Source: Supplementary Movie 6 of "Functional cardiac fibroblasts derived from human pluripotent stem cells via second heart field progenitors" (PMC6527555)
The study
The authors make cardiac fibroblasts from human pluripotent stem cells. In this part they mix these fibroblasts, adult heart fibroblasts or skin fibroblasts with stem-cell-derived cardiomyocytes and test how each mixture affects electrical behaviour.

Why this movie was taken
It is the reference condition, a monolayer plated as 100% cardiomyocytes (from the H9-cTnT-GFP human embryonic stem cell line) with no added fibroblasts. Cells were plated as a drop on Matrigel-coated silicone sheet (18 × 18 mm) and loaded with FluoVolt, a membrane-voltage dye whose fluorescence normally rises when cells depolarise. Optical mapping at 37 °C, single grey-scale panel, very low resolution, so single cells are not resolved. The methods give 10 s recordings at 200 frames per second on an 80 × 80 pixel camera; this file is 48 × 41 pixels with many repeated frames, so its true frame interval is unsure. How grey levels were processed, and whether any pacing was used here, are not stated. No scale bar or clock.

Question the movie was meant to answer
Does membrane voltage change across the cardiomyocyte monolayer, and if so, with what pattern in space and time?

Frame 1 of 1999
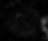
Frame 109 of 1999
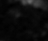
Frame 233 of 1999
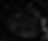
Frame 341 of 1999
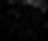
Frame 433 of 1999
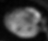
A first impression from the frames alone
Faster marginal rhythm that drifts through every phase of the sheet's beat without resetting it. Seen: the sheet fires every 233 ± 2 frames, while the top margin repeats about every 202 and the right side about every 198. Right-side onset therefore leads the sheet's upstroke by a growing amount (about 12 frames near 572, 48 near 770, 80 near 970) and later trails it slightly (1761). Marginal waves thus fall throughout the sheet's rest period, yet the sheet's interval, entry side and spread stay almost unchanged. Established: a coupled neighbour firing in excitable diastole would usually capture or reset the tissue. Inference: the nominally single monolayer contains electrically isolated excitable groups, or the junction is too weak for marginal current to excite the larger sheet. Either would matter when this is the fibroblast-free reference.

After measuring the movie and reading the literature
Separate heart-cell islands beat at their own rates
Beside the main sheet of beating heart cells in one recording, small patches across dark gaps keep their own rhythms, and none of their 9 beats that fell in the sheet's resting phase triggered the sheet early, most simply because the patches are not connected to it.

What could not be tested comes first: nothing in the file shows whether cells bridge the gap, and this is one preparation with nine sheet beats. The cause is therefore inferred.

The first reader's observation is real. In this fibroblast-free reference culture the cardiomyocyte sheet fires every 233.4 file frames (SD 1.6), a top-edge cluster every 202 and a right-hand spot about every 198. The marginal signals have steep upstrokes and plateaus. With different periods, marginal firing slides through the sheet's whole cycle; right-side leads of 9.8, 45.2 and 77.4 frames match the reader's list.

The sheet does not respond measurably. Nine marginal firings (5 of 9 top, 4 of 10 right) fell in its late rest, and 0 of 9 advanced its beat. Sheet intervals do not follow top or right phase (R2 0.13 and 0.15, n=8). Injected changes of 4 frames would be found in 86-87% of trials for both; 2-frame changes usually would not. Entry site and spread repeat in 9 of 9 beats. The sheet does not detectably alter the top cluster; the same test on the right spot is too weak to tell.

The margin is not one rhythm. A top-left spot runs near the sheet's period and a lower-right spot varies from 205 to 234 frames. Both hint at interaction, but on eight intervals and twenty comparisons. A corner stripe is partly scattered sheet light.

The plain explanation is best: separate, self-beating islands at or beyond the drop's edge, unconnected to the sheet. The signal nearly vanishes in the top gap, by inference about 1 mm wide (scale). The right gap is only about 0.3-0.5 mm, and its sheet edge brightens by 3-4 grey levels with the spot in 2 of 2 usable events, most likely blur. A thin bridge stays possible there. So the reader's first alternative, isolated groups, is favoured, while 'coupled but too weak' is not excluded; I rate the interpretation partly supported.

None of five opened fibroblast co-culture movies shows comparable islands; with no second pure cardiomyocyte movie, nothing follows about fibroblasts. I found no mention or plot of the islands in the paper. Its 'uniform conduction' fits the main sheet. True time is uncertain: 200 frames per second would give 0.86 Hz against about 2.2 Hz in Fig. 10c.

Separate human cardiomyocyte islands with different rates are already published, as is synchrony on contact. This is an ordinary example, useful as a reminder to mask edge islands before averaging.

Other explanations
1. Thin bridge or very weak coupling, too weak to capture the sheet (source-sink mismatch): about 10%. For: small islands beside a large sheet; narrow right gap; 3-4 grey-level rise at the right sheet edge; effects below about 4 frames not excluded; sheet effect on the right spot poorly tested. Against: the large sheet should drive a small load more easily, yet the top cluster's intervals vary by only 1.1 frames.
2. Conduction block at a strip of non-excitable cells in one continuous culture: about 4%. For: darkness does not prove absence of cells. Against: nominally no fibroblasts; rounded drop-like outline. Not separable from the lead without structural staining.
3. Motion, scatter or reflection artefact: about 1% for the top and right islands. For: the corner stripe does contain scattered sheet light. Against: a copy of the sheet cannot have a 198-202 frame period; action-potential shape. Blebbistatin was in the plating medium but is not stated for mapping; no ratiometric or contraction-blocked movie exists to test motion directly.
4. Spliced or repeated frames: under 1%. One exact duplicate pair among 499 sampled steps; a repeat would not change the period in only part of the image.

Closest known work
Nearest: PMC5363803 (opened): voltage imaging of 970 patterned human iPSC-cardiomyocyte islands of 50-1000 µm; separate islands in one field 'showed heterogeneity in spontaneous beat rate', less so in larger islands. Same: separate islands with own rhythms by voltage imaging. Different: deliberate patterning, genetically encoded sensor, no test against a large neighbouring sheet in the passages read. What is left as new here: only an unplanned example beside a large sheet, with a bound on sheet timing.
PMC517946 (opened): two separate rat myocytes beat independently, then synchronise within 90 minutes of contact. Same principle, single cells.
PMC8178324 (opened): clusters with different intervals synchronise on attachment and recover shorter intervals on separation. Same principle, forced contact.
PMC12900431 (not opened; abstract): phase response curves of human iPSC-cardiomyocyte spheroids.

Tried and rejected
Scatter as the source of all marginal signals: rejected by distinct periods, though it explains part of the corner stripe. Phase-dependent change of sheet timing: not found for top or right, with positive controls for both. Event-averaged spread into gap and sheet edge: absent at the top edge (3 of 3), small positive at the right edge (2 of 2), too few and too blurred to decide. Phase lock of the top-left spot and phase-dependent intervals of the lower-right spot: weak leads only; 20 pairs tested, and the top-left fit is badly conditioned (fitted amplitude 31 frames against SD 4.4). Sheet effect on the right spot: null but underpowered. Edge signals in 7a: irregular and weak, not accepted.

